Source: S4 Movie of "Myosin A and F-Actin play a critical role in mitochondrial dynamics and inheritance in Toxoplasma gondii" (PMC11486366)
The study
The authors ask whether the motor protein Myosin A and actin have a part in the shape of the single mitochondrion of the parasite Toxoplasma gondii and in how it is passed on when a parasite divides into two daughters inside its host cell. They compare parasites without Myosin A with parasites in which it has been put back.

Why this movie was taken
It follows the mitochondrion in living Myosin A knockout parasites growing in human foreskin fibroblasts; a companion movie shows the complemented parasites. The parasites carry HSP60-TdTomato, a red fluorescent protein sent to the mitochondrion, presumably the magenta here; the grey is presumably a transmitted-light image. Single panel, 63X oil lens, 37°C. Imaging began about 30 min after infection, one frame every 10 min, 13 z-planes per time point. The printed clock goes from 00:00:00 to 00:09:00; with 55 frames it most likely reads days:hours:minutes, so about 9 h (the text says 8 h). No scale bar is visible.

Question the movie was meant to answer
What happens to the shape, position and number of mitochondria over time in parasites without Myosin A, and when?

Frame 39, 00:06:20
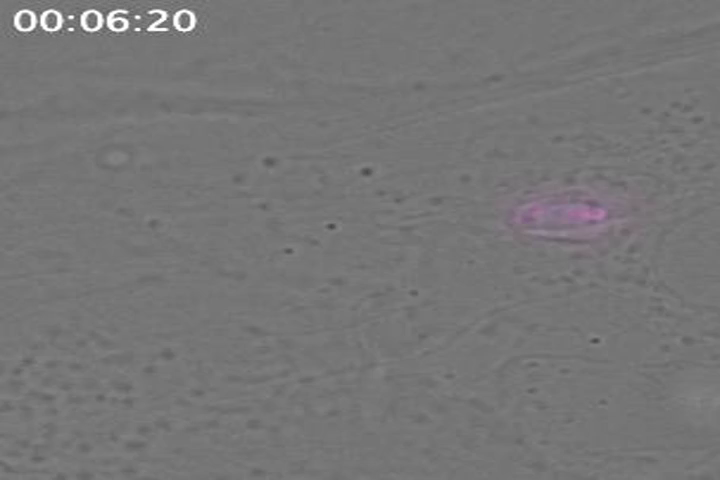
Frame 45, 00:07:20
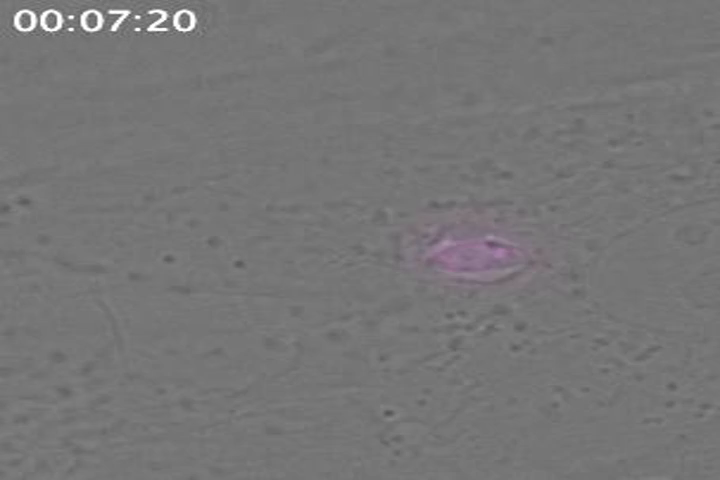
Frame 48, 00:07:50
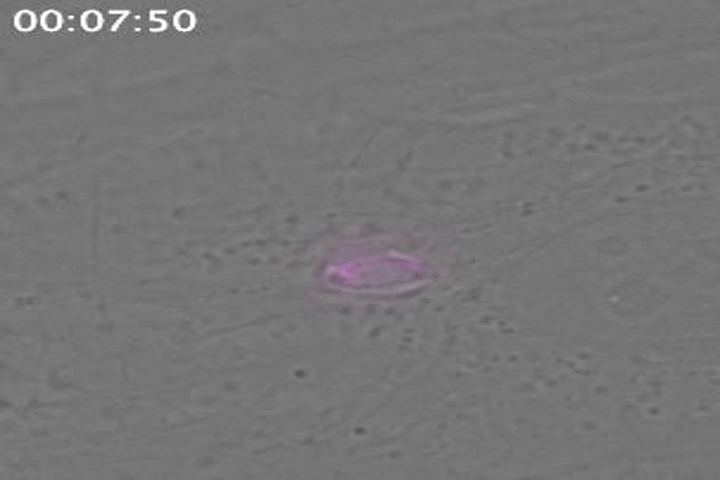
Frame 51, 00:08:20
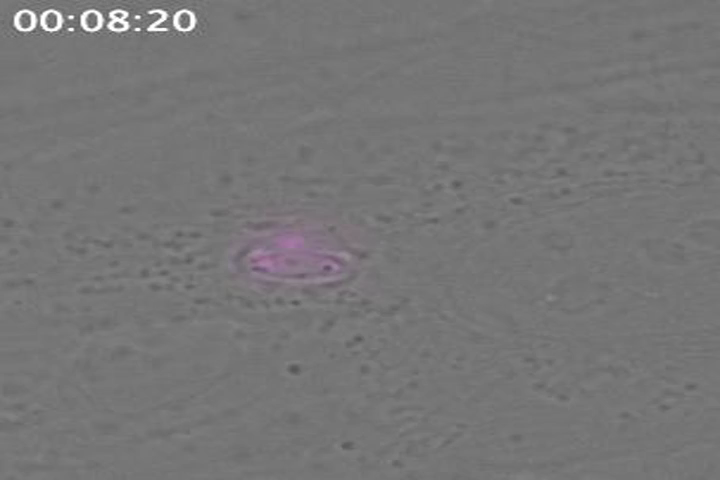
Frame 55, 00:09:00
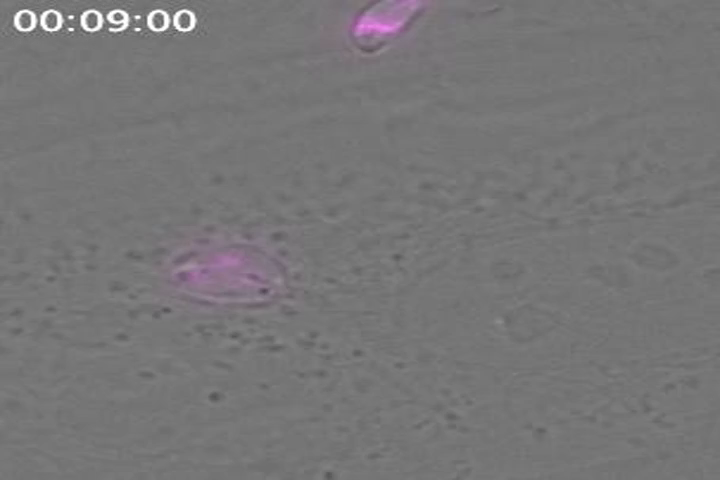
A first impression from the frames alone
Mitochondrial signal leaves the parasite's outline before a second body outline is clear. At 07:50 HSP60-TdTomato traces an open oval inside the body. By 08:10 a lobe with its own focus sits outside the refractile outline, while the nucleus-facing half of the body looks nearly empty of signal. A second contour only begins to show around the outer focus at 08:20 and becomes clearer later. In ordinary endodyogeny (established knowledge) the mitochondrion enters daughters that already have their scaffolds inside the mother, so signal should not precede a body. In a mutant suspected of faulty inheritance, the early lobe could be mitochondrial material pushed out of the parasite, or a branch that missed a daughter (inference). A second parasite lying at another depth, with its outline out of focus, is the simplest competing reading. The notes end by favouring two parasites, but the order of events deserves a test.

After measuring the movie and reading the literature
Mitochondrial lobe beside parasite marks its second daughter
In the one dividing Toxoplasma parasite filmed here without Myosin A, mitochondrial label appears beside the sharply focused body about 20 minutes before a second body comes into view, and the paper already shows this lobe and labels it as the new daughter cell.

This is one parasite and one event, and the movie has no daughter-scaffold or membrane marker and no separate z-planes. Whether a second body was present when the lobe appeared therefore cannot be shown from the pixels.

A Toxoplasma parasite builds two daughters inside itself, and its single mitochondrion stays outside them until they are almost out of the mother. The first reader saw mitochondrial signal beside a Myosin A knockout parasite before a second outline was clear, and asked whether material was being pushed out.

The lobe is real. The share of signal far above the lower body edge is at most 0.22 through 07:50, then 0.32-0.40 from 08:00 to the end, in 7 of 7 frames. The two periods stay apart in 9 of 9 cut-off combinations, though opposed alignment errors of 4 px would blur them, and the spread of foci within frames overlaps slightly. The lobe starts one frame earlier than reported. The nucleus-facing half is not empty. The body outline is broken on the lobe's side, so 'outside' means outside the sharp contour, not outside a membrane.

A second contour is faint at 08:20 and clear from 08:30 by eye. A score meant to date it failed, since earlier frames also exceeded random positions. The lobe's peak lies inside the fitted outer arc in 7 of 7 frames, but only 47% of its pixels do at 08:00 and 57% at 08:50, and the fit is weak. The delay is one of visibility.

The simplest reading is two daughters separating at slightly different depths, with the mitochondrion shifting into the second; the stack spanned only about 2 µm, and entry is known to be late and fast.

The paper already displays this event. Fig 5B draws two cells in this parasite at 460 min and arrows the lobe as 'New cell' in the panel labelled 480 min. Its text cites this movie for branches that migrate only after daughters emerge, the opposite of signal preceding a body. Mitochondrial material outside parasites is known for LMF1 or IMC10 loss and the double mutant, and some knockout parasites lack a mitochondrion, so a missed branch is possible but unlikely here.

None of 3 other movies can test the order; the one listed as S3 resembles the complemented series. What Myosin A contributes to this event is untested. Interest is low.

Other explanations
1) Rotation or refocusing of two already separate parasites, with little mitochondrial movement: about 9%. For: foci and edge sharpness change from frame to frame. Against: one lasting step. It overlaps the main explanation and needs the z-planes to separate.
2) Mitochondrial material pushed out of the parasite, or a branch that missed a daughter: about 5%. For: mitochondrial material lies outside parasites lacking IMC10 or LMF1 and in the residual body of the Myosin A knockout with LMF1 knockdown; about 10% of Myosin A knockout parasites lack a mitochondrion (Fig 2B). Against: the lobe stays beside the other focus and both bodies carry signal at frames 52-55. Not excluded at 08:00.
3) Compression or display artefact: about 1%. The colour signal is blocky, but the lobe lasts 7 frames and is in the authors' figure.

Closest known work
Nearest: PMC11486366 (source, opened), the same parasite and lobe, read as the new cell; nothing in the main observation is left as new. PMC7018656 (passages opened): the mitochondrion is not incorporated until daughters have almost completely emerged; segregation defects in the LMF1 mutant. PMC9845740 (passages opened): branches enter at the latest stage as parasites emerge; mitochondrial material outside parasites on IMC10 loss, a different mutant and fixed cells. PMC8406264 (review, passages opened): entry is very late and very fast. PMC10983951 (preprint of the source): seen in search only, not opened.

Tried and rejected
An outer-arc score could not date the second contour: it was also above the null 95th percentile in frames 42-48, before the lobe. The signal step was stressed: it held in 9 of 9 cut-off combinations, but opposed 4 px alignment errors would blur all 9. The 'empty half' was tested and not found. Ordering in the complemented division movie failed because outlines are too faint.

